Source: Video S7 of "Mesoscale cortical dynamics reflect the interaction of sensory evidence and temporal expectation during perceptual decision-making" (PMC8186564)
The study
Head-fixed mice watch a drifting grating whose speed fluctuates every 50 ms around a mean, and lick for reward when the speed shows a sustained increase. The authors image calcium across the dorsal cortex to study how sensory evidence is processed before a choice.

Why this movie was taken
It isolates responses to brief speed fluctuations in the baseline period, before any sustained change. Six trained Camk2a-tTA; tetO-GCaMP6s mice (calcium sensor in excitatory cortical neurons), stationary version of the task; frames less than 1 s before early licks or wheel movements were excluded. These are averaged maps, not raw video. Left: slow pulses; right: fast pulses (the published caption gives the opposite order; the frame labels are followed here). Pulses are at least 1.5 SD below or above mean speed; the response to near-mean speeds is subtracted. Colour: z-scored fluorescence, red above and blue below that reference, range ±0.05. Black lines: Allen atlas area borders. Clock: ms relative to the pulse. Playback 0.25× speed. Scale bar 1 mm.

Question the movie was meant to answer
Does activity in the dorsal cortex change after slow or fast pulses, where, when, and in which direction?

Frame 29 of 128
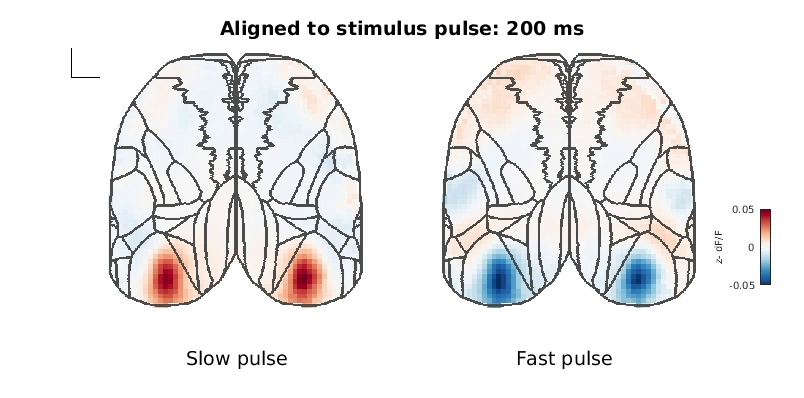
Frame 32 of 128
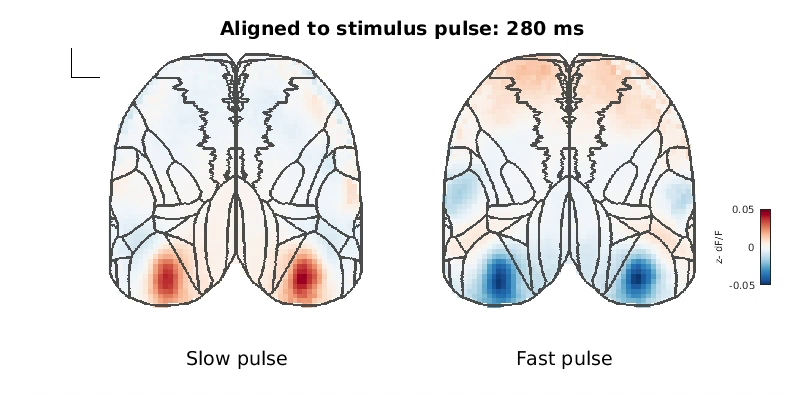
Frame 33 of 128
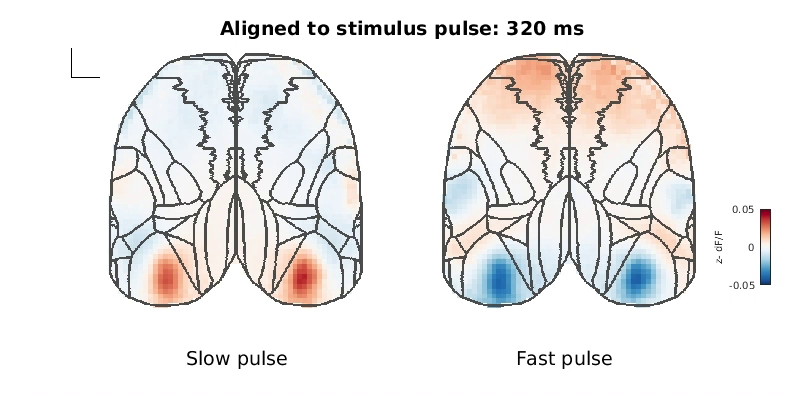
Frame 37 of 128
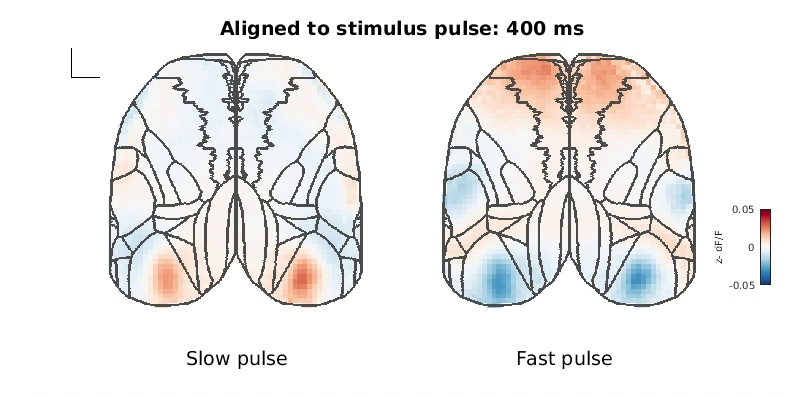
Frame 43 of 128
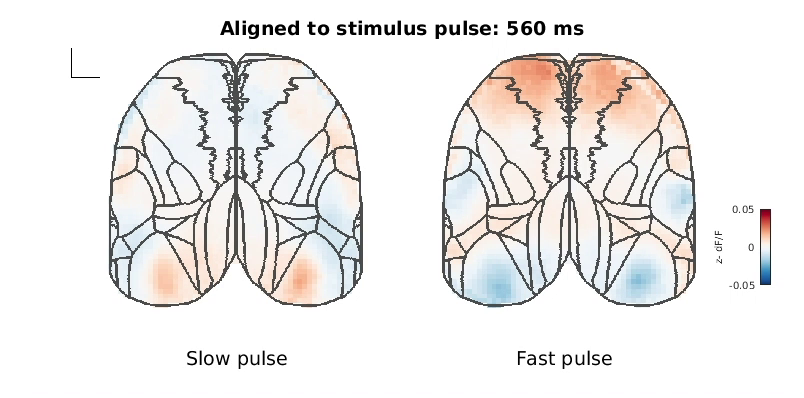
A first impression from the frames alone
Higher visual band takes the sign opposite to V1, and the slow-pulse deficit outlasts V1 mainly in one hemisphere. Frames: from about 160–200 ms the band is above reference after fast pulses and below it after slow ones, on both sides. After slow pulses the deficit is still clear near 1000 ms in one hemisphere, when V1's excess is almost gone. Inference: these areas may carry a positive speed signal that could feed frontal cortex, which shares their sign. Surround suppression outside the grating's representation is an alternative. The one-sided persistence fits neither simply and may include ongoing activity in neighbouring barrel or auditory cortex.

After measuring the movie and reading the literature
Speed-sensitive visual areas respond opposite to primary visual cortex
Visual areas in front of the mouse primary visual cortex brighten after fast blips and dim after slow ones, the reverse of primary visual cortex, as the authors already report; the dimming lasts on both sides, and its modest left-right difference is unexplained.

What could not be tested comes first: the movie is one average of six mice, so left against right cannot be tested mouse by mouse, and no grating was moved or area silenced.

The opposite sign is real. Converted to values by atlas area, VISrl, VISal and VISa lie below reference after slow and above it after fast pulses in 22 of 22 distinct frames from 200 to 1000 ms, in 6 of 6 area-sides. VISa on one side is close to noise after slow pulses. V1 and VISpm do the reverse.

The slow-pulse deficit outlasts V1 on both sides in VISrl: V1 has halved by frames 35/37, VISrl only by frames 70 and 89. At 1000 ms VISrl is -0.0077 and -0.0118. Only VISa looks one-sided (-0.0016, -0.0099). After fast pulses the excess barely outlasts V1.

The side difference is wider than the band, reaching trunk somatosensory cortex and V1, and equal or larger differences occur late elsewhere. In the regression movie, which subtracts each sample's starting fluorescence, VISa is nearly symmetric, but VISrl leans the same way by up to 0.006, against my reading. Running sessions lean that way too after fast pulses. Uneven mice, drift or a difference in preparation between sides are the likeliest causes, by inference. Fig 5F looks mirrored against the movie, so the side is unknown.

Tuning explains the sign best: anterior areas prefer faster motion (PMC9170684). The reversal is anterior and anterolateral, not a ring, and is stronger in naive mice whose V1 response is weaker. By eye, early speed regression in VISrl is positive in all visible single-mouse traces. Slow pulses alone are less uniform: at least one trained and one naive mouse go the other way, and the VISrl slow deficit is near zero in running sessions. A directional surround remains possible. Movement is unlikely for the pooled speed signal, since VISrl survives correction (Fig S9), but that does not isolate slow pulses.

A frontal feed is untested. Naive mice have the band with a weak frontal response, so it is not sufficient.

The source reports the reversal, longer decay and naive control, and plots them in Figs 5, 7, S7, S8 and S10. What is left is an undiscussed left-right difference in one average: weak, and scored low.

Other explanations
1. Surround suppression outside the square grating patch: about 12% as main cause. For: focal V1 response, patch stimulus. Against: no ring and a stronger naive band with weaker V1. A directional surround is not excluded; moving the grating is the missing test.
2. Haemodynamic residue: about 3%. Data are 405 nm corrected; neighbours move oppositely by 200 ms. Ratio correction can leave residue, and no uncorrected maps are available.
3. Movement or barrel spill: about 5% for the early band. VISrl stays positive beside a negative barrel field after fast pulses; Fig S9B and E keep the VISrl course after movement correction. S9 is stimulus regression, both signs pooled, so it does not test slow pulses alone; movement could add to the late asymmetry (about 15%).
4. Left/right preparation, coverage or registration difference: about 10% for the asymmetry; same-side leaning in running and regression fits.
5. True lateralised persistence of slow evidence: about 5%; needs single-mouse left/right traces.

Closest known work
Nearest: PMC8186564 (source, opened): same sign, order, longer decay and naive control. Left as new: only an undiscussed left-right difference in one pooled average.
PMC9170684 (opened in passages): two-photon tuning; AL, RL and AM favour fast-varying stimuli, PM slow. Same preference; differs in passive noise stimuli, no brief pulses.
PMC6510533 (opened in passages): bilateral widefield activity, with symmetry falling away from the midline; bears on lateral side differences, not the same stimulus.
PMC8967903 (not opened, abstract): running-speed correlations are negative in anterior extrastriate cortex.
Andermann 2011, Marshel 2011: only through citations, not opened.

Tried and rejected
My earlier statement that the asymmetry is absent from the regression is withdrawn: it holds for VISa, but VISrl leans the same way. Isotropic surround ring: not found. Band as mirror image of V1: rejected, naive band larger with smaller V1. Naming the anatomical side: rejected, figure and movie look mirrored. First colour-decoding script failed on import. The decode finds V1's expected sign and focus, a positive control.

